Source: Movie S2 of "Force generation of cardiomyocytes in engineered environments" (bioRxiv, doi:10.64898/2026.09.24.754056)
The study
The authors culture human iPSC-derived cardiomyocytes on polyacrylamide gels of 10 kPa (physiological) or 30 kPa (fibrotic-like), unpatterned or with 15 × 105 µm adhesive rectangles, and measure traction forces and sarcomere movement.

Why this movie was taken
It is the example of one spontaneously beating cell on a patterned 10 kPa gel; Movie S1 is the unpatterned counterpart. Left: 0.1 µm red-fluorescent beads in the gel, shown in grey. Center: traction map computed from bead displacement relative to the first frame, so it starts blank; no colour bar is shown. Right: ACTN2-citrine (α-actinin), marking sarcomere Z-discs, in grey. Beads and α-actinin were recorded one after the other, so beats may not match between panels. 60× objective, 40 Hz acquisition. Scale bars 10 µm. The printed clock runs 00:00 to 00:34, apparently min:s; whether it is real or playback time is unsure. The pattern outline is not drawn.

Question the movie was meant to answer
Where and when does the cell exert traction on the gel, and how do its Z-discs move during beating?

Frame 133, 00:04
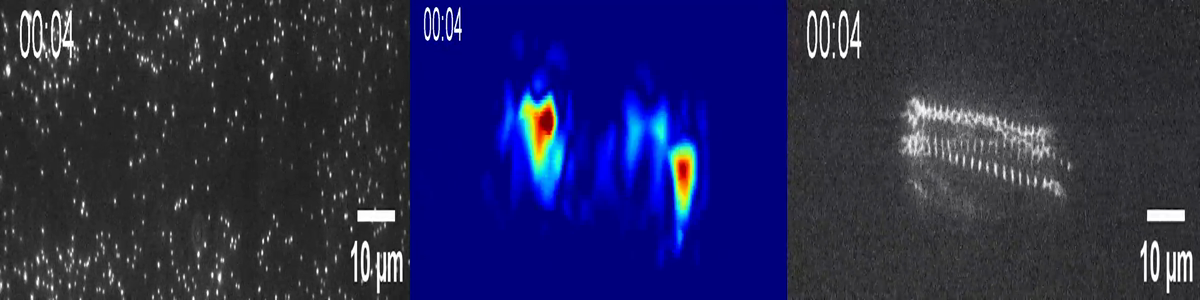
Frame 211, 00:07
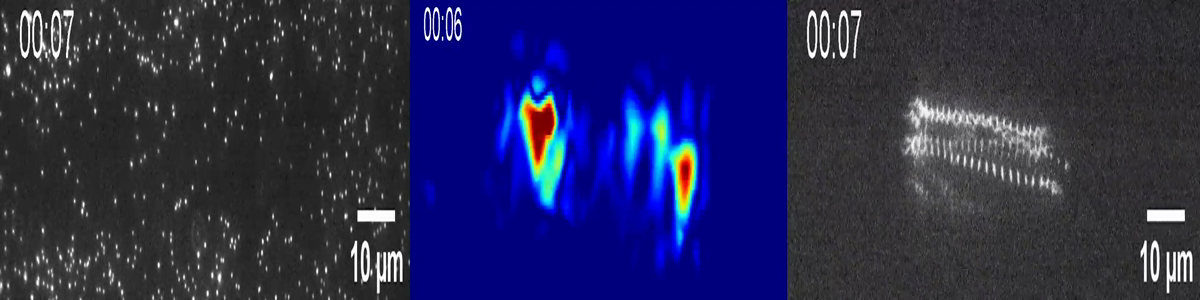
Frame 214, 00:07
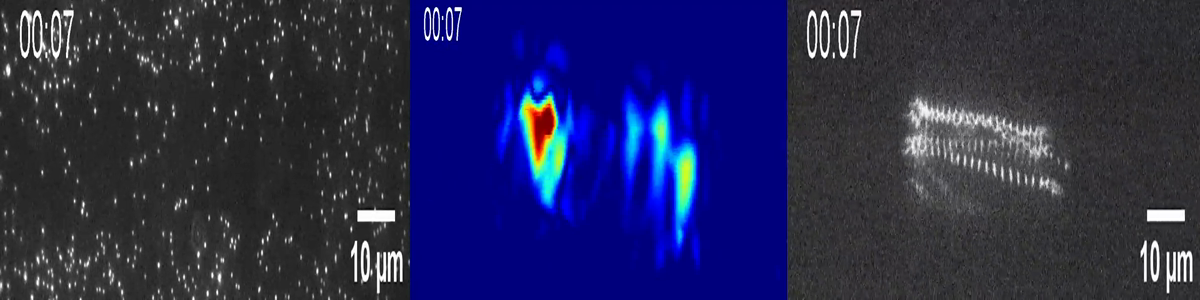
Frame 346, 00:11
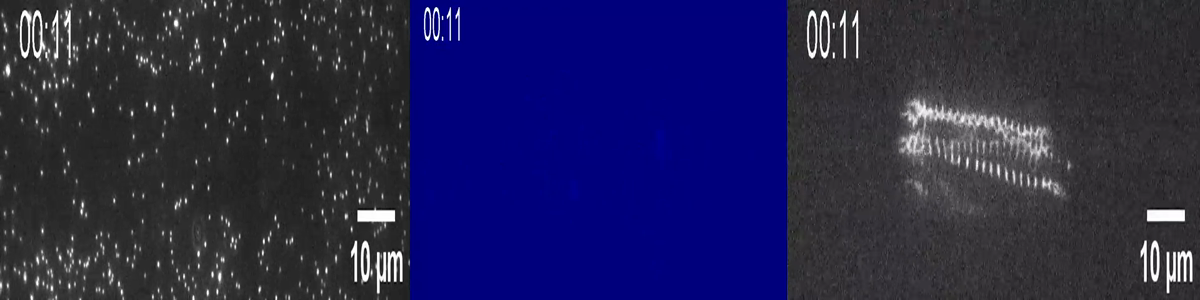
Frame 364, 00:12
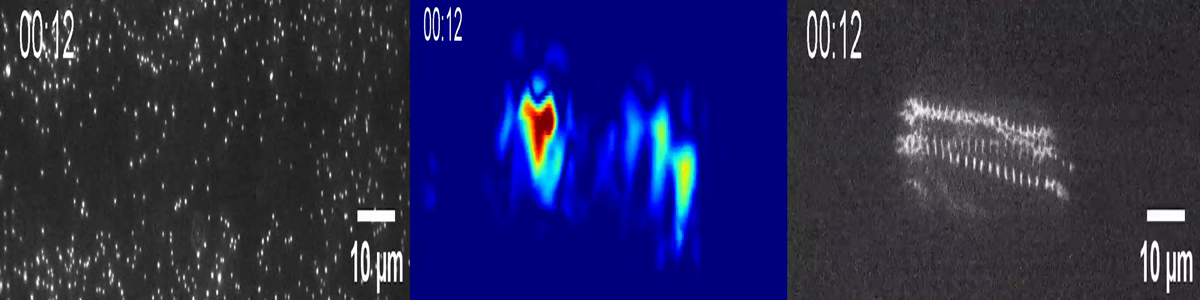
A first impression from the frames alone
The cell loads its gel from the tips but also unloads it from the tips first, so rise and release follow different spatial paths. Seen: at similar low-to-intermediate traction, the maps differ with beat phase. During rises (355, 526, 1036; also the onsets at 858 and 947) the tip of the broad end is as strong as or stronger than its inner part. The split end's outer site is clear at 355, 526 and 1036. During releases (148, 888, 976) both tips are faint or absent and the inner sites remain. The notes report the same order in bead motion. Established: on a linear elastic gel with fixed adhesions and one common force, the pattern should scale up and down without changing shape. Inference: load is redistributed within each beat, perhaps because end sarcomeres give first, because bundles relax at different times, or because peripheral adhesions slip or are viscoelastic. The notes treat this as a mild asymmetry; loop-like behaviour at both ends makes it the strongest unexplained mechanical feature. Map amplitudes are unreliable, so bead paths must carry the claim.

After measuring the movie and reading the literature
Heart cell's grip shifts inward during each beat
In all 14 pulls measured from one cultured heart cell, the pull on the soft gel built up mostly at one end and then faded from sites further in, while a separate recording of the same cell shows one half shortening and letting go before the other.

What could not be tested comes first. This is one cell. Beads and Z-discs were filmed in different beats, and neither calcium nor adhesions were imaged, so the cause is inferred. The only other movie, of an unpatterned cell, gave mixed results: of 8 outer/inner bead pairs, 4 were positive in at least 7 of 8 beats and 4 were near zero.

A beating cell on an elastic gel is often pictured as two poles pulling with one force, so its traction pattern should grow and shrink without changing shape. In this cell it changed shape in every beat measured. Where an inner bead is at half its peak, the left tip bead lies further along its path on the rise than on the release, by 0.17-0.39 of its peak in four pairs, 14 of 14 beats each. Three right-end pairs, comparing the outer lower row with the inner upper row, give 0.15-0.26, also 14 of 14. A simulated fixed-shape pull with real noise gives about zero. My inversion shows left-end force at half contraction falling from 0.52 to 0.28 of peak, and force further in going from -0.10 to +0.22, in 14 of 14 beats.

The reading 'both tips release first' is too broad. Along the right upper row the loop is weak or absent (0.093, 13/14; 0.009, 7/14), and a bead beyond that bundle's end lags. The right end's two sites lie at ends of different myofibril bundles, and the upper and middle ones release late. A first right-end centroid even moved outward; it moved inward only once limited to that end. The map effect also fades near peak signal.

In the separate alpha-actinin recording, left-half sarcomeres shorten and lengthen first, and those right of centre lag by a median of 8-14 frames, in 16 of 16 beats in each of three bundles. This matches the inward shift at the left and is my preferred cause (about 70%). Tip adhesion slip and out-of-plane motion remain possible. Whether the left leads by earlier activation or by mechanical competition cannot be told.

The paper shows peak maps, total force and a relaxation time; its Fig 3a shows out-of-step Z-disc traces from what looks like this cell, without discussing the order. Sarcomere competition in such cells is published, with emphasis on random variation (PMC13574337, opened). What remains new is a repeating order in one cell alongside a traction pattern that changes between rise and release.

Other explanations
1. Adhesion slip or viscoelastic adhesions at the tips as main cause: about 12%. Does not by itself predict the sarcomere delay, but was not tested, as adhesions were not imaged.
2. Cell tilt or out-of-plane motion: about 6%. Not tested; no height channel.
3. Gel viscoelasticity or poroelasticity: about 4%. A uniform lag should give one sign of loop; tip beads lead and inner beads lag. No gel model was run.
4. Map reconstruction artefact: about 3% for the bead result. Raw bead paths loop, the fixed-shape null does not. It does affect map amplitudes: the right inner value jumps between two branches. I did not rerun the authors' own pipeline.
5. Video compression, drift or camera row delay: about 2%. Opposite signs occur at the same image row, drift was subtracted, keyframe-near and -far beats agree at r=0.983.
6. Bundles relaxing at different times: part of the best explanation at the right end; does not explain the left end, where all three bundles share the order.
Remainder, about 3%, unknown.

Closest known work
NEAREST, OPENED: PMC13574337 (passages; not the whole text). Same ACTN2-citrine hiPSC heart cells on patterned gels of 5-85 kPa. Same: serially linked sarcomeres fall out of step, compete, and overextend late in contraction. Differs: it stresses largely stochastic beat-to-beat variation; here the order repeats. My mutual/serial correlation ratios are 0.36-0.67, mixed rather than purely fixed, from 1.6-3-sarcomere blocks and another tracker, so not directly comparable. Its model passes gel force uniformly along the chain. No rise-versus-release traction comparison in the passages read. LEFT AS NEW: the repeated order in one cell together with a rise/release change in its traction pattern.
NOT OPENED, abstract openings only: PMC7932984 (biphasic myofibril relaxation); PMC6597731 (sarcomere lengthening waves); PMC12900557 (alpha-actinin-2 tension); PMC9663467 (costamere anchorage).
Searches covered open PubMed Central titles and abstracts only.

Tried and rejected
Maps alone were not trusted (right inner site jumps between branches). A first right-end centroid over all inward-pulling (negative) forces moved outward, 0-1 of 14 inward in six settings; I judged that small reversed forces in the left half entered it, limited the window, and then found 13-14/14 inward. That window was chosen after seeing the first result, so the right-end shift carries less weight than the bead pairs. Bead pairs were also picked after seeing the loop map, though the null used the same pairs. The keyframe check gave r=0.55 with weakly moving beads included and 0.983 for strong beads. A simple one-way wave was not accepted. S1 analysis failed on script errors; its mode 1 does not return fully to baseline, and one S1 bead (199, -0.42) disagrees with its neighbours. Not run: calcium, adhesion, gel-viscosity or height tests (no such data), S1 sarcomere timing, and the authors' own pipeline.

